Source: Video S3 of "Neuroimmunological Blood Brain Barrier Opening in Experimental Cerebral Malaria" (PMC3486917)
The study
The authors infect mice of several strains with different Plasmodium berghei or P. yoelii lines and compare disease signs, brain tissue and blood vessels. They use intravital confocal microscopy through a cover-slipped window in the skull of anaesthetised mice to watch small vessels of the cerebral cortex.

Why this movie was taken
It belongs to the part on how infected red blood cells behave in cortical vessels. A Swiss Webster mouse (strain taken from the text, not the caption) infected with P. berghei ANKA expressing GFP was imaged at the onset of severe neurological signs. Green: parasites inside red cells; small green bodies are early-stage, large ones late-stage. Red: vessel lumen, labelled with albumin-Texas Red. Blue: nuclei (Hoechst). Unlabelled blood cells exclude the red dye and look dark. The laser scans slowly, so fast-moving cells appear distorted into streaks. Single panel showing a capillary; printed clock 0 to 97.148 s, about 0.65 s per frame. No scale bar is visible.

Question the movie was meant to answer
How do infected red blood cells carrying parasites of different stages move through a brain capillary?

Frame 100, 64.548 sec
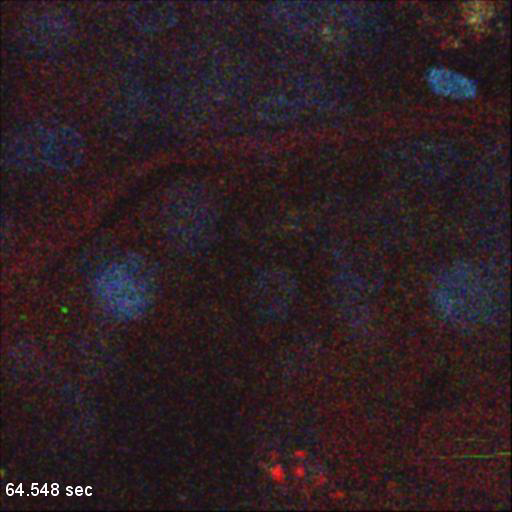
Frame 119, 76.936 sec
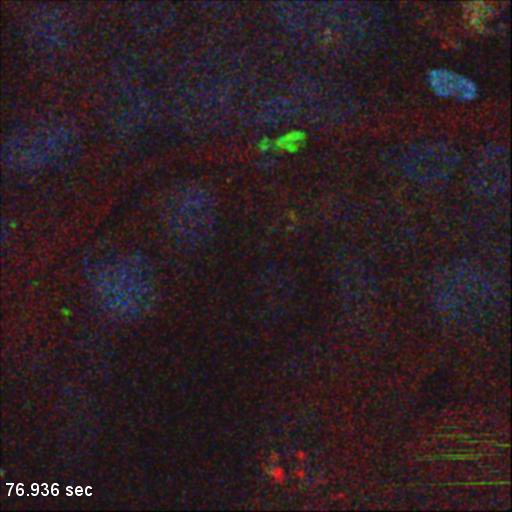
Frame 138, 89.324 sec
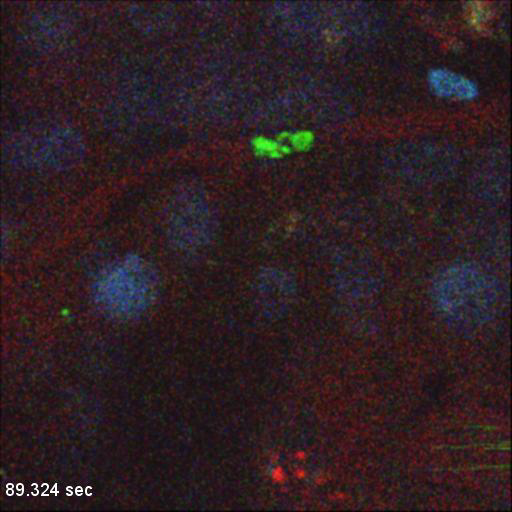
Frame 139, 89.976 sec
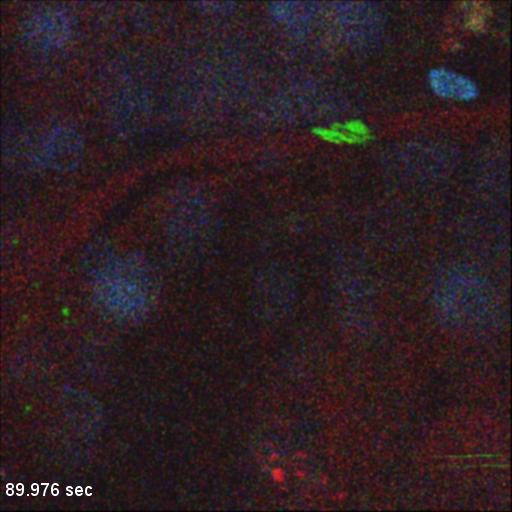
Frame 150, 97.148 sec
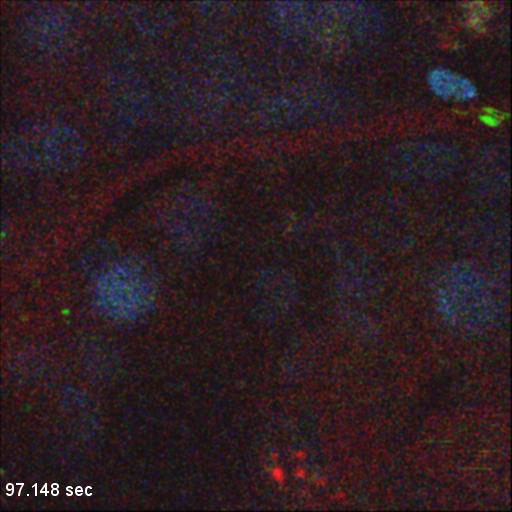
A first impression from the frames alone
One restrained cell coincides with loss of cell traffic in the whole branch. Seen: before frame 101 a GFP-bearing cell is caught in this lumen about once a second. While the lobed cell creeps, no other infected cell is seen in the branch and dye-free gaps are scarce, yet streaks continue in the neighbouring vessel. A dash and a long spindle follow as soon as it has left (frames 131-132). Inference: a small, temporary resistance may switch off red-cell delivery to a branch without lasting sequestration. Repeated many times this could impair oxygen supply. The causal order is open, because a drop in branch pressure could slow both cell and traffic.

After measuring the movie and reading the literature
One slow infected cell, one stalled brain capillary
In one capillary of one infected mouse, each of four times that a large infected red cell crept through, passage of other blood cells fell to its lowest level while a neighbouring vessel kept flowing; whether the cell caused the stall or was caught in it was not tested.

The test that would decide cause, flux at the feeding bifurcation before the cell brakes, cannot be run here, and the substitute is mixed: of three holds that can be scored, traffic is clear in the last frame before one (frame 100), absent before another (136), and low before the third, when the large cell is already entering (frame 10). What follows is therefore a firm coincidence and an inferred cause.

A brain capillary is barely wider than a red cell. In Video S3 a lobed, parasite-filled cell appears in frame 101, creeps at about 1.1 um/s, jumps to the edge in frame 125 and is gone by about 130. In those 30 frames no other GFP cell is seen in the visible lumen. Dark gaps from unlabelled cells become scarce but not provably absent: seven small scattered blobs remain away from the held cell. The neighbouring vessel streams on unchanged.

The same happens in 4 of 4 holds. Each has a lower shadow score than every equally long stretch outside holds, narrowly in two. An artificial cell added to hold frames is detected. The first reader's rate of one infected cell a second fits only frames 58-100; frames 1-9 have no infected cell at all, though shadows still pass. 'Whole branch' means about 75 um of one vessel in one mouse.

The likeliest mechanism is a piston: in a single-file tube nothing behind or ahead can move faster than the plug. Slow cell and missing traffic are then mostly one fact, and each hold counts as about one sample. A GFP cell in every stop and a steady neighbour favour this (about 0.70). Against it stand the quiet frame before the fourth hold, a tissue shift just before the second, and Video S6, where several branches slow together. All four holds are first seen in one stretch, so a narrowing may contribute.

The source paper already holds most of the idea: slow passage and possible temporary hypoperfusion for this movie, and slowed neighbouring cells stated for P. yoelii in Fig. S2 and Video S6. Short stalls by rigid cells or leukocytes, and their oxygen dips, are known outside malaria. Left as new are the per-hold count for P. berghei and the neighbour comparison. A further hint, that the stalled column holds few other red cells instead of a queue, rests on four stalls and an untested baseline. Nothing here measures oxygen or repeated harm.

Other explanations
1) Flow falls first (upstream pressure, another plug outside the field, tissue movement) and the cell stops with it. For: quiet frame 136 before the fourth hold, the tissue shift at 46-50 just before the second, S6 branches slowing together with dimming, S2 slow side branch without visible plug. Against: neighbour flow unchanged; a GFP cell in every stop; no comparable stop without one. About 0.17.
2) A local narrowing or an unseen crawling leukocyte in the stretch x 221-265 delays large cells. For: 4 of 4 holds are first seen there; the authors name crawling leukocytes. Against: a large spindle (frame 132) passes without a hold and no dye-free body persists there; the main cell is held a second time at the right edge. About 0.10; may act jointly.
3) Chance or poor detection. Against: 4 of 4 holds, ghost control, window ranks. About 0.03.

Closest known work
Nearest: PMC3486917, the source (opened). Same: infected cells slow other blood cells (stated for P. yoelii) and temporary hypoperfusion (suggested for P. berghei). Left as new: a per-hold traffic count for P. berghei in Video S3 (4 of 4 holds) with a neighbour-vessel comparison.
PMC13334891 (review, opened in excerpts): transient capillary stalls from leukocytes, rigid or aggregated red cells or platelets; about 15 s on average in one OCT study, more after acute windows. Same kind and time scale; no malaria case in the excerpts.
PMC12340613 (opened in excerpts): stalls drop capillary oxygen, which recovers with flow; this covers the oxygen inference, outside malaria. It saw no hypoxia-producing stalls under isoflurane.
PMC3561179 (opened in excerpts): stop-and-go of P. berghei infected cells in placenta, with flow stopped by tissue shape change: the reverse order in another organ.
PMC13351919 (abstract opening only): rigid red cells at bifurcations in vivo.

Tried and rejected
S6 streak-texture metric failed its positive control (fast and slow phases gave equal values although plain by eye) and is not used. The first shadow score was contaminated by the frame 46-50 shift and was redone. Mean red contrast of the lumen did not change in one direction in all holds: upstream 13.3-17.9 in holds, 13.4-16.2 elsewhere for the longer periods. Blob count: 13 in 30 hold frames against 1.67 per frame outside, so reduced, not zero. Order-of-events test before each hold: mixed. Per-frame Poisson statistics rejected because a stopped column is one sample. Left-edge green dot rejected as a second held cell in the lumen.

